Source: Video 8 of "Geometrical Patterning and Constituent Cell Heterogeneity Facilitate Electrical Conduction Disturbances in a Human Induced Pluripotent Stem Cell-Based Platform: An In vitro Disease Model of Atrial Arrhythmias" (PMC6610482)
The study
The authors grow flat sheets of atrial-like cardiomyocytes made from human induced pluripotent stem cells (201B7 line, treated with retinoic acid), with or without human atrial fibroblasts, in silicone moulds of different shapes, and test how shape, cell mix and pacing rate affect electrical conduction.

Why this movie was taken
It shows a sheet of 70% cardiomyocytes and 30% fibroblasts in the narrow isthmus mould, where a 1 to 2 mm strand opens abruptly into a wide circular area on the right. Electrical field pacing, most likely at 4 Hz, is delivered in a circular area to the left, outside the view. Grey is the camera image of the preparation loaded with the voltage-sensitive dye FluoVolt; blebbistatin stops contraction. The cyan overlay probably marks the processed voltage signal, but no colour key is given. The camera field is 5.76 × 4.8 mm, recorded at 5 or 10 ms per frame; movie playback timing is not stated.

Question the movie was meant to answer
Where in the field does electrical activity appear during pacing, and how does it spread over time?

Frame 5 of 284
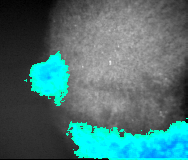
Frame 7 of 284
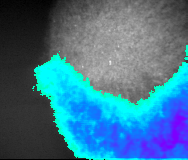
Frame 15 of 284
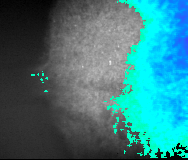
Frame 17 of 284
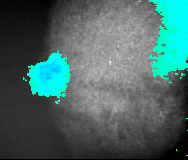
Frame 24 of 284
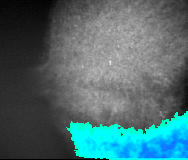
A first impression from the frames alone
The lower source is locked 3:2 to the paced side although the visible link between them blocks. Frames and notes: mouth beats come about every 12.5 frames and lower-border beats about every 18.7 (near 4, 23, 42, 60, 79). The pair repeats every 37.5 frames without visible drift. Yet each isolated mouth wave stops within a fraction of a millimetre. If the strand is the only tissue bridge, as the mould description suggests, a blocked bridge should leave the two sides independent. Inference: the lock could come from subthreshold current through the mouth, from fused beats resetting an outside focus or circuit, from conduction below the display cutoff, or from the field stimulus reaching the wide area. Two excitable regions kept in a rational rhythm across a blocked expansion would be notable, because 'blocked' would not mean electrically isolated.

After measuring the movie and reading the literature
Two heart-cell regions beat near 3:2
In one recording, a wide sheet of heart cells beat 15 times while the paced strip feeding it beat 23 times, very close to two for three, but the recording cannot show whether the two rhythms are truly locked or only nearly matched.

The tests that would settle locking cannot be run here: there is no stimulus marker, no unpaced record of this dish, no stepped pacing and no long recording. What follows is one dish at two pacing rates.

A thin strand of atrial-like heart cells and fibroblasts is paced from the left and opens into a wide sheet. At 4 Hz the mouth beats 23 times, every 12.51 frames, and the lower border of the sheet 15 times, every 18.73 frames. These are about 250 and 375 ms. The first reader's count is right.

'Locked' is not established. The delay between the rhythms shortens by about 0.06 frame per three paced beats, under or near 10 ms in five seconds. That is a hint, not a refutation. Also, 14 of 14 lower-border intervals are nearly equal, with alternate intervals differing by at most about 2 ms across thresholds, though the right edge alternates by 3 ms. Paced beats reach the mouth at two quite different moments of the wide cycle, so a strong pull should make intervals alternate. The pull is weak, absent or cancels. The equality also speaks against stimulus capture, which would give unequal gaps.

'Blocked' needs narrowing too. Only 8 of 23 mouth beats stand alone; the rest fall in classes that meet the wide wave. Before the lower beats examined the field is almost blank, so the source lies below the view; focus and circuit cannot be told apart.

Video 9, the same field at 4.5 Hz, cuts both ways. The ratio is near 4 in four intervals, then 2.4 and 2.7. Yet 6 of 7 wide beats begin 6.2-7.6 frames after a mouth beat, and those six mouth waves travel further than the ten others that stay separate. This favours coupling at that rate, unless longer rest of the sheet explains the greater reach. The wide period also changes from 375 to about 885 ms, which simple independence does not explain.

The paper plots the 4 Hz rhythm in Fig. 7A, calls it block and does not discuss it. Its spontaneous cycles of 402 ± 130 ms make a 375 ms rhythm ordinary. Nearest in print, PMC12900431 tests N:M locking and parasystole in human stem-cell heart clusters.

I favour a nearly independent rhythm at 4 Hz (about 50%). Weak locking remains possible (about 27%), since a match this close has a 1-2% chance under a flat prior.

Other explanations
1. True weak 3:2 phase locking by electrotonic current or fused beats: about 27%. For: closeness to 3:2; 6 of 7 phase-clustered wide beats and longer mouth reach in Video 9. Also 15 of 23 mouth beats in Video 8 fall in classes that touch the wide wave, so the link is not always silent. Against: near-equal intervals, slow drift, ratio breaks in 2 of 6 Video 9 intervals.

2. Direct stimulus capture or delayed conduction through the mouth or a hidden path: about 8% for Video 8. Against: only 7 of 15 wide beats follow a mouth onset by 7-8 frames; the other 8 follow by about 1 frame, with equal 375 ms spacing and a similar map at the lower border. A fixed or Wenckebach delay from a 250 ms stimulus should give unequal gaps. The bipolar electrode was in the left circle. For Video 9, slow 4:1 conduction is a real possibility for 6 of 7 beats; the seventh (frame 213) arises at the bottom with no visible bridge.

3. Reentry outside the view with its own locking: about 12%. For: wave runs bottom, right, top. Against: view is blank at frames 21-22, 39 and (but for a single pixel) 97, so no circuit is seen and none is excluded.

4. A hidden faster common clock (8 Hz; strand 2:1, wide 3:1): about 2%. Fits equal spacing; no evidence, drift against.

5. Splice, repeated frames or display artefact: under 1%. The frame pairs found identical fall in quiescent gaps.

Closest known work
PMC12900431 (opened at passages) is nearest: periodic stimulation of spontaneously beating hiPSC-cardiomyocyte spheroids gives N:M locking, with phase response curves and a modulated-parasystole model. Same: human iPSC heart-cell oscillator meeting a periodic beat, N:M ratios. Differs: deliberate forcing of a spheroid, locking tested. Left as new here: only the setting, one dish with a near-3:2 rhythm beyond a blocked narrow-to-wide expansion, locking untested. It cites older work of Moe, Jalife, Antzelevitch, Guevara and Glass (seen only as references).

PMC12666964 (not opened, abstract): clinical parasystole, constant interval, entrance block, fusion beats.

PMC517946 (not opened, abstract): myocytes joined by narrow channels; no pacing or block in the abstract seen.

PMC6610482 (source, read in passages): block and traces, ratio not discussed.

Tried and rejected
Repeated or spliced frames. Capture with 250/500 ms or Wenckebach spacing in Video 8. Threshold effects: 12 threshold pairs keep 23 and 15 beats and a negative drift slope. Visible reentry circuit: none before lower beats. Video 9 as a clean second lock: fails in 2 of 6 intervals, though 6 of 7 beats are phase-clustered. 'Within 1 ms equality' was dropped for 'about 2 ms' because thresholds and regions differ.

